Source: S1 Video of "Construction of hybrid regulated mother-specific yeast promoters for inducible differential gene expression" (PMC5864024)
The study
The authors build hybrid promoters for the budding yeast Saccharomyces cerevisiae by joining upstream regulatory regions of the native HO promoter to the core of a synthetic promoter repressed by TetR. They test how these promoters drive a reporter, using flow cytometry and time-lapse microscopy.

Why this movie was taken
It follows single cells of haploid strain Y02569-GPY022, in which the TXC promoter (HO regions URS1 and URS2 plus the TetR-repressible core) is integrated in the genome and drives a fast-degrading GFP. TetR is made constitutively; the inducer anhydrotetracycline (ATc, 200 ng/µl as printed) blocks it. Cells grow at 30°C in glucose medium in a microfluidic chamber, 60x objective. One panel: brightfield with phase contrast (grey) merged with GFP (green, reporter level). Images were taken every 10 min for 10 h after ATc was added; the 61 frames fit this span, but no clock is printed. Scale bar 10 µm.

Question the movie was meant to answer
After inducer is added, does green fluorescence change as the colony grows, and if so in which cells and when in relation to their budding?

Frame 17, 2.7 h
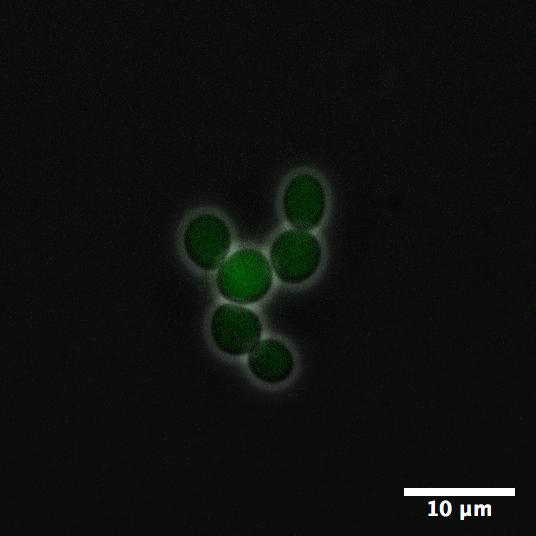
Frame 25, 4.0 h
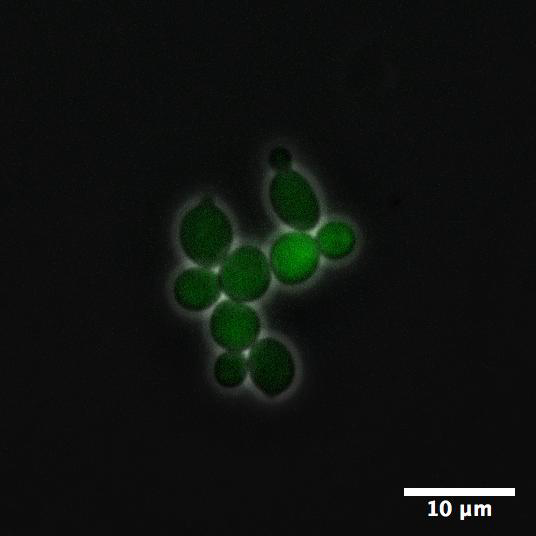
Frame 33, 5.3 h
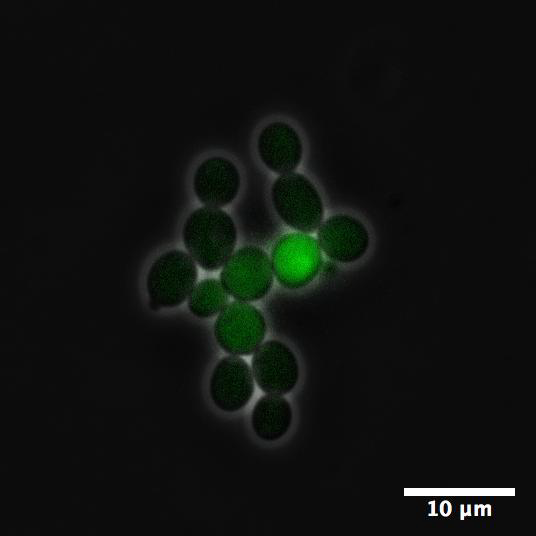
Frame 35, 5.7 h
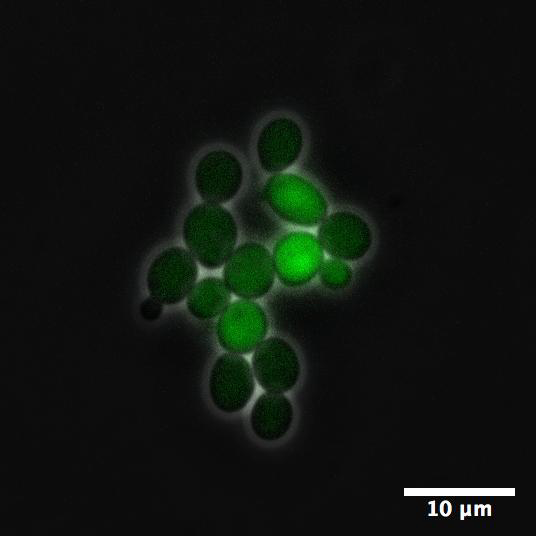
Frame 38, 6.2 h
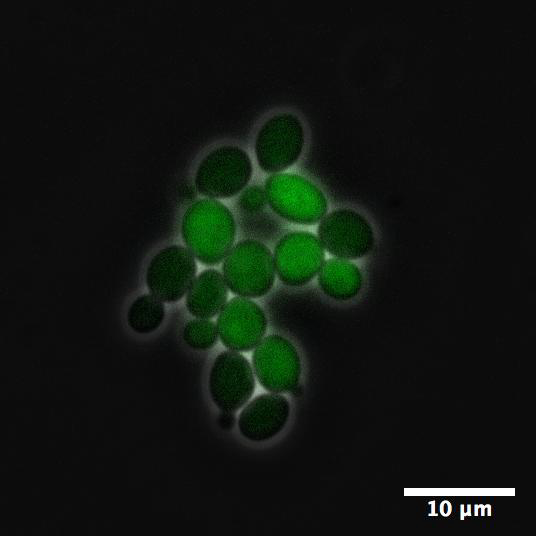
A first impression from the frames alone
Founder pulses shrink after the third round while younger mothers still fire strongly. Frames: the upper founder is brightest in its second and third rounds (3.0-3.7 h, 5.0-5.7 h), then moderate near 7.0 h and weak near 8.7 h. The middle founder is strong at 2.7 and 4.5 h, and then makes three weaker pulses. The lower founder is strongest near 5.7 h and weaker at 7.5 and 9.0-9.3 h. Meanwhile first daughters at 7.7-8.0 h and a granddaughter at 8.7 h are among the brightest cells. Pulses persist, so output falls more than occurrence does. Inference: replicative age, shorter G1 (the middle founder's weak fourth round followed a short interval), central crowding, bleaching or local medium could each explain it. The notes report variable height but not a decline common to all three founders.

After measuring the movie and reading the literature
Founder yeast flash dimmer after their second flash
All three starting yeast cells flash less green after their second counted flash, a fall the paper's own heat map already plots, but three cells in a movie whose brightness itself drifts and jumps cannot show whether cell age is the cause.

The promoter is built to fire once per cycle in cells that have already budded. The first reader saw the three starting cells flash less strongly later while younger mothers looked bright.

What cannot be tested should come first. The founders' ages are unknown, no constant second colour was filmed, and time, age and firing number rise together. The cause is therefore open.

The fall itself is real in 3 of 3 founders. Their raw pulse peaks are 85, 113, 82, 57; 140, 216, 119, 56; and 70, 112, 64, 60. Each is strongest at its second counted pulse. Once a resting-cell baseline is removed, the fourth pulse is below the first in only one founder, so the fall is mostly a fall from an unusually high second pulse.

The contrast with younger mothers is suggestive but unproven. Counting only pulses that finished before the film ended, founders lie below 5 of 6 late younger pulses, p = 0.083; with unfinished ones, p = 0.24. Among younger mothers, three of five rise from first to second pulse and two fall. Only one completed third pulse exists, and it falls. Founders also rise from first to second, so young cells that are one or two firings behind are not a matched control. I first counted all younger mothers as falling; that included unfinished pulses and is withdrawn.

The brightness scale also moves. Resting cells drift from about 30 to 10 units. All 11 tracked cells brighten at frame 34 and 11 of 15 at frame 61. A movie of another strain jumps at the same two frames and dims overall. Something shared by the recordings is inferred: lamp, focus, camera offset or medium. The first jump exaggerates the second pulse of two founders, but one founder had peaked before it. Measured relative to the resting baseline, late founder pulses are higher than early ones, so the size of the fall depends on the correction chosen. In the second movie, two founders also weaken by their third wave, within the general dimming.

Shorter G1 is contradicted in all three founders. Crowding fits only the central founder. Growth is too small, and the reporter's half-life of about 29 minutes argues against simple bleaching.

Fig 4B of the source paper already plots the founders' fall, scaled cell by cell and without comment. The nearest other paper opened, PMC7806131, gives native HO levels in mothers without successive rounds in the passages read.

Conclusion: a real, already plotted decline in three cells, of unproven cause and no firm evidence of ageing.

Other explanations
1. Output falls with number of firings, or with age (about 30%). For: 3 of 3 founders fall from pulse 2 to 3, as does cell 6 (1 of 1 completed young case); 2 of 2 S2 founders. Against: all 3 founders rise from pulse 1 to 2; fourth pulse below first in only 1 of 3; cell 9's second (19) is weaker than any founder pulse; regression on 27 pulses gives log peak on pulse number -0.11+-0.09 and on time -0.16+-0.07 per 10 frames, inseparable, and some of those 27 were cut by the film end. Founder ages unknown.
2. Shorter preceding G1 (<5%). Separation-to-bud times, read by eye +-1 frame from Fig 4B and S4 Fig: 4,6,5,6; 5,5,5,5; 5,5,5,6 frames for founders 1-3. Not shorter, 3 of 3.
3. Central crowding or local medium (about 10%). Only founder 1 is central (under 20 px); 2 and 3 lie at 41-62 px, overlapping cell 4 (55-70 px), which pulses at 111-114 raw. Medium untested.
4. Bleaching or display gain alone (about 5%). GFP falls with a half-life near 29 min, so protein is renewed; does not explain cell 10's late pulse.
5. Dilution by growth: founder area rises by at most about 24%; minor.

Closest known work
PMC5864024 (source, opened): nearest; same cells and the decline is plotted in Fig 4B. Left as new here: absolute heights on one scale, the comparison with younger mothers, and the brightness steps shared with S2 Video; none is a biological discovery.
PMC7806131 (opened at passages): native HO-GFP by single-cell time-lapse, as percentage ON and level in mothers and daughters; the passages read do not resolve successive rounds.
PMC3723585 (opened at passages): tetO promoters in single yeast vary with cell-cycle phase and in mRNA per cycle; supports ordinary variation, not age.
PMC7641740 (keyword look, no match).
Searches on HO output and age found nothing direct; a remembered paper on stochastic HO expression was not found and is untested.

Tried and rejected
'6 of 6 younger mothers fall': withdrawn, included pulses cut by the film end and omitted cell 10. S2's giant cell as a constant reference: too dim late. Automated segmentation for measurement: merges and missed cells, so tracked discs were used; cells 9 and 12 and the S2 founders were anchored by hand. Production estimate with fitted decay: late founders 71, 64, 75 against young 12-159, no difference. Contrast to baseline: late founders 4.6-4.8, higher than their own first pulses (0.9-2.8), i.e. a relative measure reverses the decline.

